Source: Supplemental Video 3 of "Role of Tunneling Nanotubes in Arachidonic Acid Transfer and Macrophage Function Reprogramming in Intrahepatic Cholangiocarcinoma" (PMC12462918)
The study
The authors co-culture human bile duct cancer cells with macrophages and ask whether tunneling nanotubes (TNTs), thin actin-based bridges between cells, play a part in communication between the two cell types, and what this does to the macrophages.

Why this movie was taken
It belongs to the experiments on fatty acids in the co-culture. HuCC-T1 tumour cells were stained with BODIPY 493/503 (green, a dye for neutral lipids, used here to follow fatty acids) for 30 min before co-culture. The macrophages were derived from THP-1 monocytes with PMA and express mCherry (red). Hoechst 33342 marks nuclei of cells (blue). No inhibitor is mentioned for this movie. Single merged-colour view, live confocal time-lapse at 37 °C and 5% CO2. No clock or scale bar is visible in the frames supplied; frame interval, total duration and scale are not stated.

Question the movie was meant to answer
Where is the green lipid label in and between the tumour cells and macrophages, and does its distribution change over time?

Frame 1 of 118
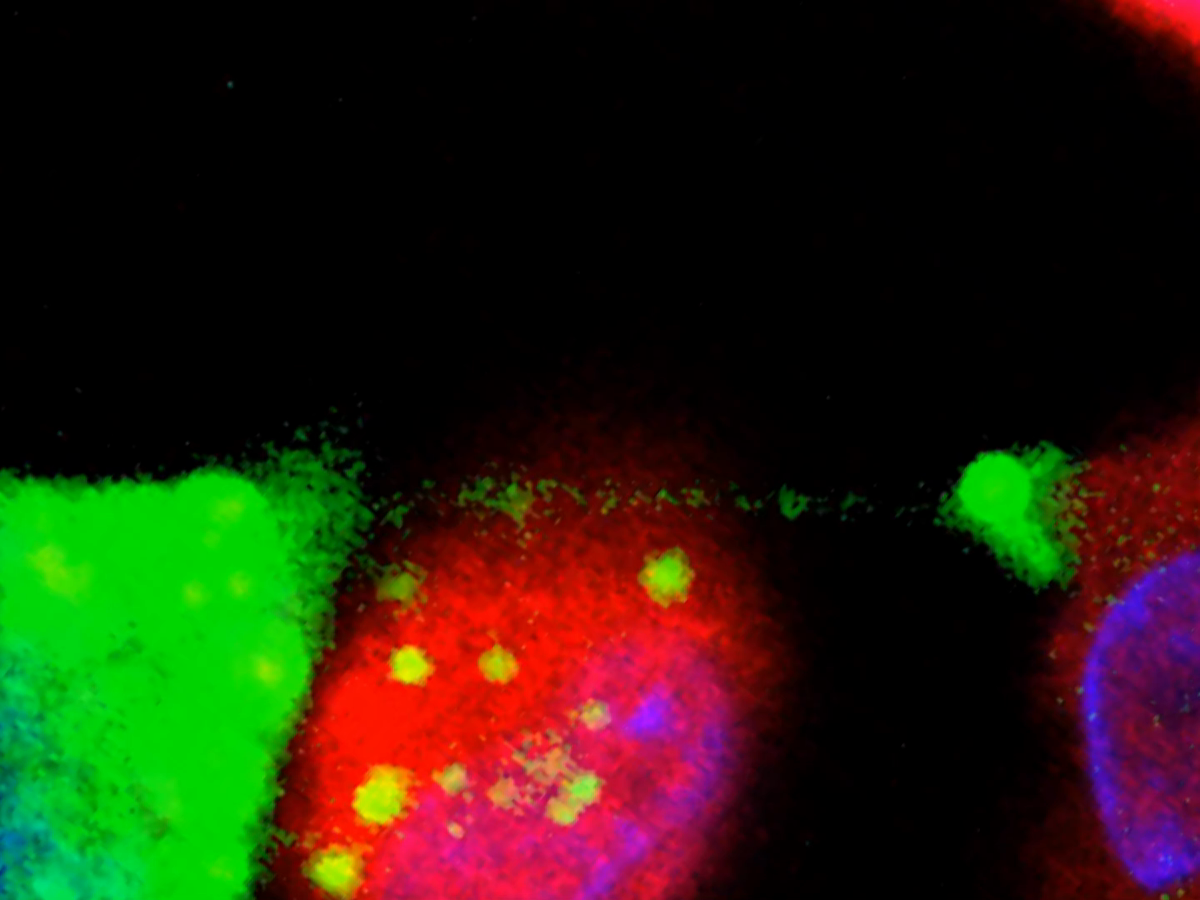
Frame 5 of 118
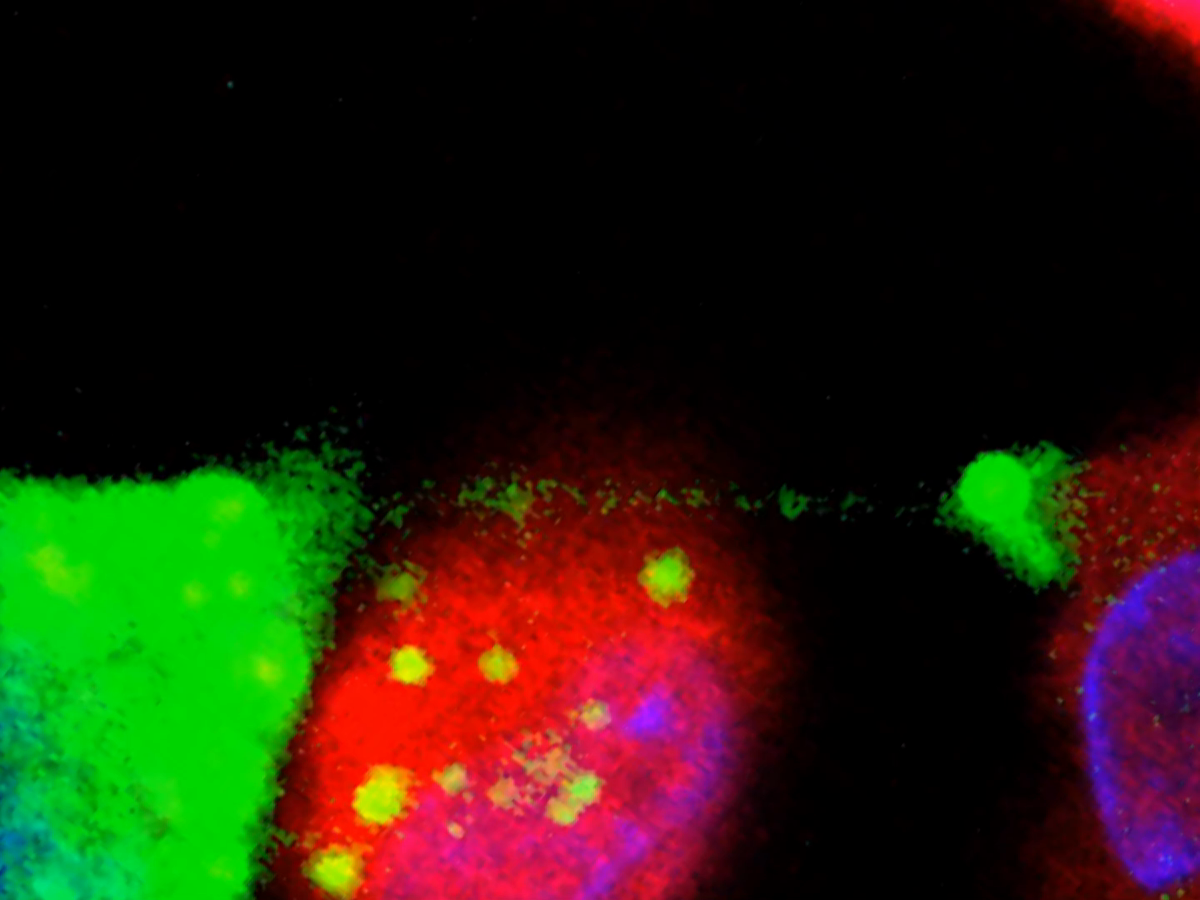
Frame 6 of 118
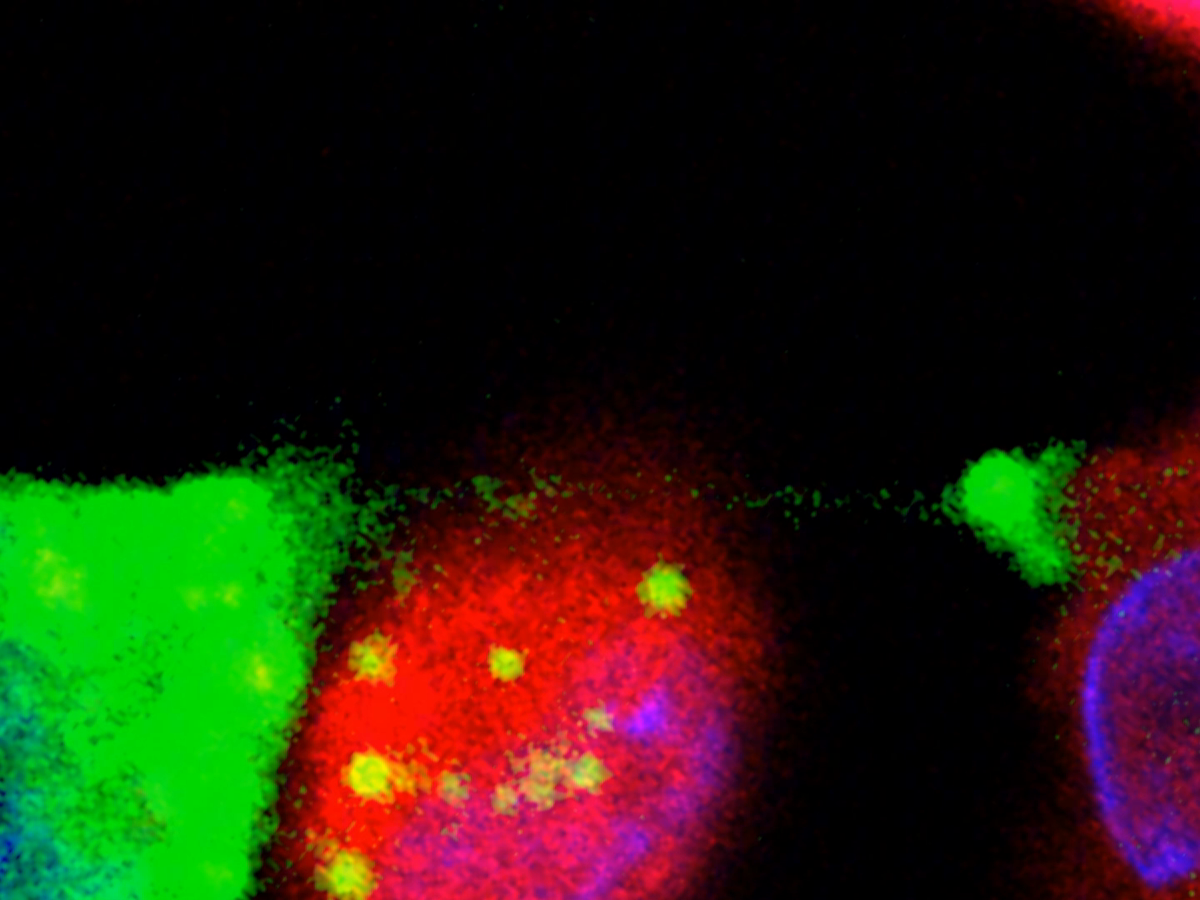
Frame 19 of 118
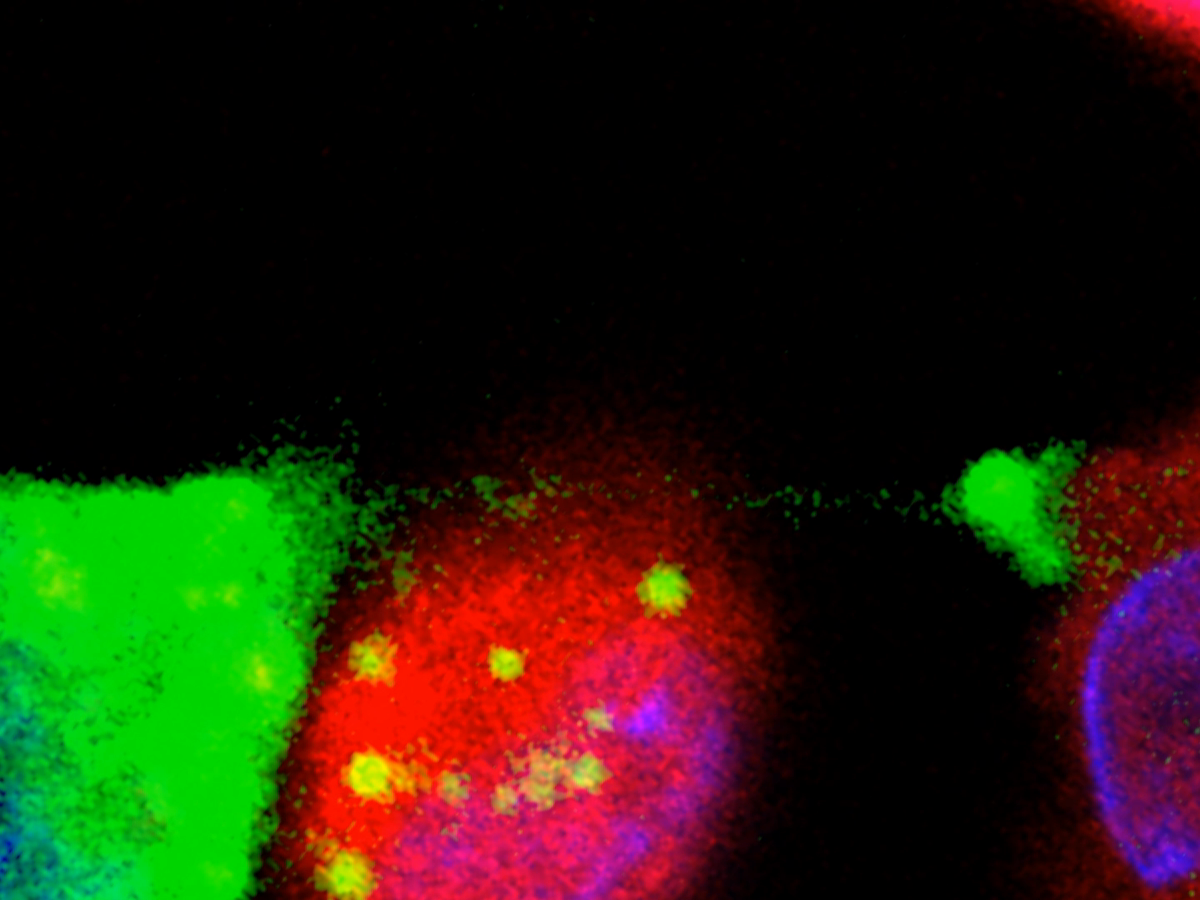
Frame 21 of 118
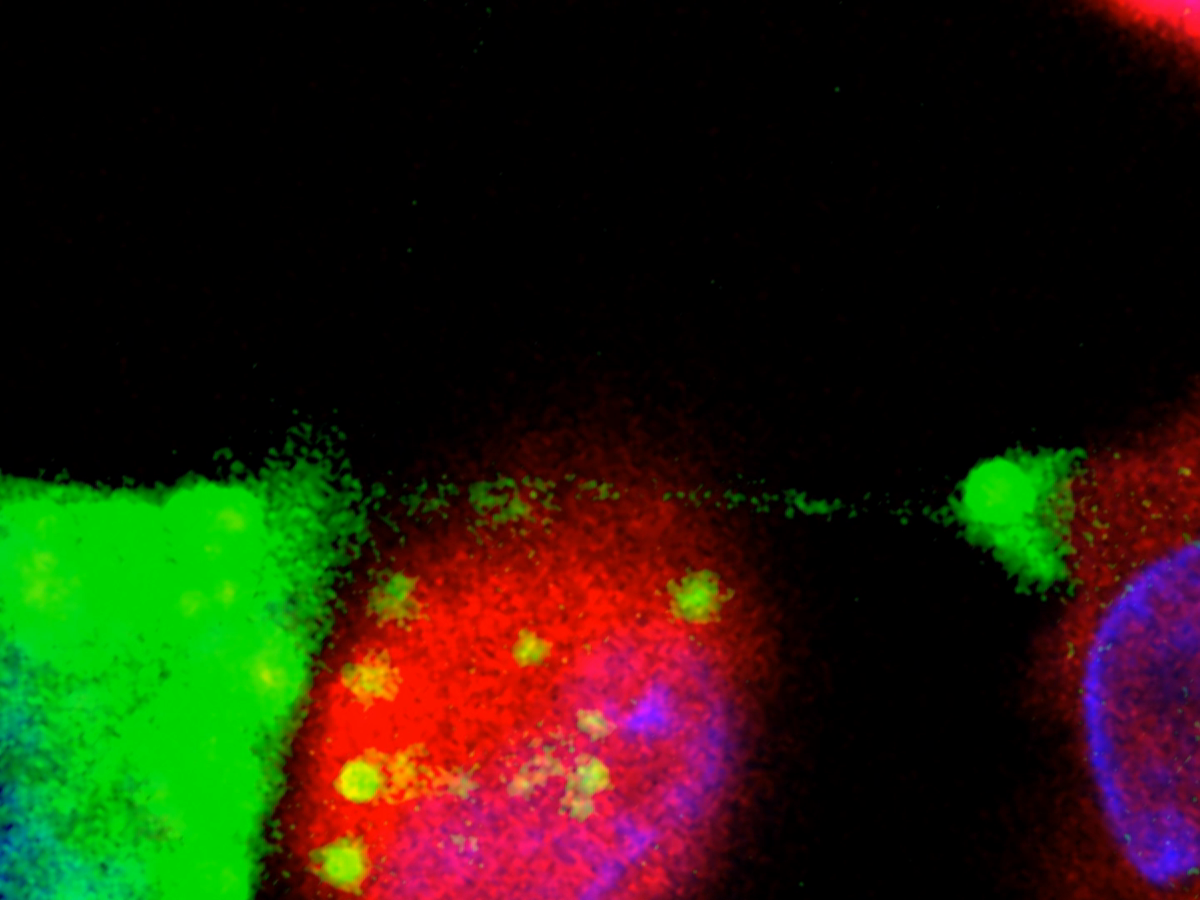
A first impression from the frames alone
The strand ends in a bright head with a dim fan along the macrophage edge, not in dispersed lipid inside that cell. Seen: this is the largest label deposit outside the tumour cell. It persists throughout as a compact head facing the gap, with a dimmer fan and limb along the macrophage margin. It shows almost no mCherry, and no discrete droplets collect inside that macrophage. Inference: it could be a closed, bulbous process tip, a torn tumour-cell fragment being nibbled or engulfed, or an extracellular particle held at a phagocytic cup. A closed tip would hold lipid at the contact without delivery; engulfment would be a route other than open-ended TNT transfer.

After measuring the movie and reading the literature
Lipid nanotube ends in bright, flared foot
In one lipid-labelled bridge from a cancer cell, and in one bridge labelled with another dye, the end on the macrophage is a bright, flared, nearly mCherry-free foot; whether it is open or closed, and whether anything passes through it, is untested.

The tests that would decide the first reader's interpretation, a z-stack of the contact and markers of membrane and cytosol, cannot be run on these movies. Whether the tube is open, closed or being nibbled therefore stays open.

What is seen is a green strand that leaves the lipid-labelled tumour cell and ends in a compact head with a dimmer fan on a macrophage. It is there in nine of nine distinct images, spanning about three minutes by the clock on Fig. 5S. The head holds almost no mCherry, 1-3 against 64-91 in the macrophage, and green gives way to red gradually across the fan. The head is clipped by the display, so its inner structure cannot be read.

The claim that no droplets collect inside this macrophage fails as stated. A punctum appears at its edge in the last two images, and the bright-field panel of Fig. 5S shows two bright droplets in a part of the cell not visible in the movie field. Neither shows passage through the foot. The punctum moves towards the limb between its appearances. Specks are denser near the foot, but some also lie over the nucleus and in another macrophage, and tracking them failed along with its positive control.

The foot recurs in one of three other movies: Video S2, one strand, another dye. That makes two of two dye-filled strands, a small number. Video S2 also speaks against over-reading it: the strand carries a similar bright bead near the tumour end, and a second macrophage with no visible strand holds a green spot from the first frame. The two arrowed bridges in Video S1 show no head in the frames viewed, and Video S4 is too coarse.

I favour a cargo-filled swelling with a flared foot at the nanotube contact. Bright field supports this, with an intact tube running into a triangular foot that merges in outline with the macrophage. That outline fits a foot owned by the macrophage as well, and a lipid droplet that excludes mCherry would mimic a closed ending. Slow nibbling is not excluded; the paper's engulfment movie addresses only whole cells.

The authors print the foot in every panel of Fig. 5S and in Fig. 3I, without naming or measuring it in the passages I read. Lipid droplets in nanotubes and closed as well as open endings are known. What remains is a new example of a familiar structure, and a caution that the claimed delivery in each movie rests on single late spots.

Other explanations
(1) The macrophage's own process or a peripheral droplet at the tube base, carrying dye picked up by exchange, about 18%. For: bright-field outline merges with the macrophage; BODIPY 493/503 is not covalently bound and can move between membranes (established knowledge). Against: almost no mCherry, and DiO gives the same shape. That droplets in the first macrophage look yellow (red plus green) was judged by eye, not measured. (2) Torn tumour fragment being nibbled or engulfed, about 12%. For: cup-like flare. Against: strand still attached, little shape change over 9 images (about 3 min, too short to exclude slow nibbling), intact tube in bright field. The paper's S4 addresses only whole-cell engulfment. (3) Loose particle stuck to the cell, about 3%: against, alignment with the strand and one repeat. (4) Display artefact, about 2%: clipping exaggerates brightness and size, but bright field shows the body independently.

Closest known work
Nearest opened: PMC4476149 (passages): BODIPY-stained lipid droplets in endothelial nanotubes, with VE-cadherin enriched at contact sites and transfer mechanism left unclear. Same: lipid cargo in a nanotube. Different: endothelial cells, no flared macrophage foot in the passages read. PMC6341166 (passages): EM of neuronal nanotubes, open-ended or closed and invaginated, cargo bulging the tube; states no evidence that immune-cell tubes are open-ended. PMC5591308 (passages): membrane aggregates travel in tumour-cell nanotubes. PMC10093384 (passages): macrophage-tumour thin connections, described as differing in open or closed ends. Not opened, listing only: PMC13625920 and PMC11838726, macrophage trogocytosis. What is left as new: only the description of a bright flared foot at 2 tumour-macrophage strands, already visible in the source figures.

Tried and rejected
Speck tracking: uninformative, because the positive control also correlated poorly. Fixed box on the head: misleading because the head drifts; replaced by segmentation. Reading the 12% loss of integrated green as delivery: rejected; clipping, bleaching, focus and drift are uncontrolled. Reading the punctum as budding from the limb: not shown; it moves towards the limb. Reading late spots as tube delivery: not shown; a strandless macrophage in S2 also holds a spot from the start.

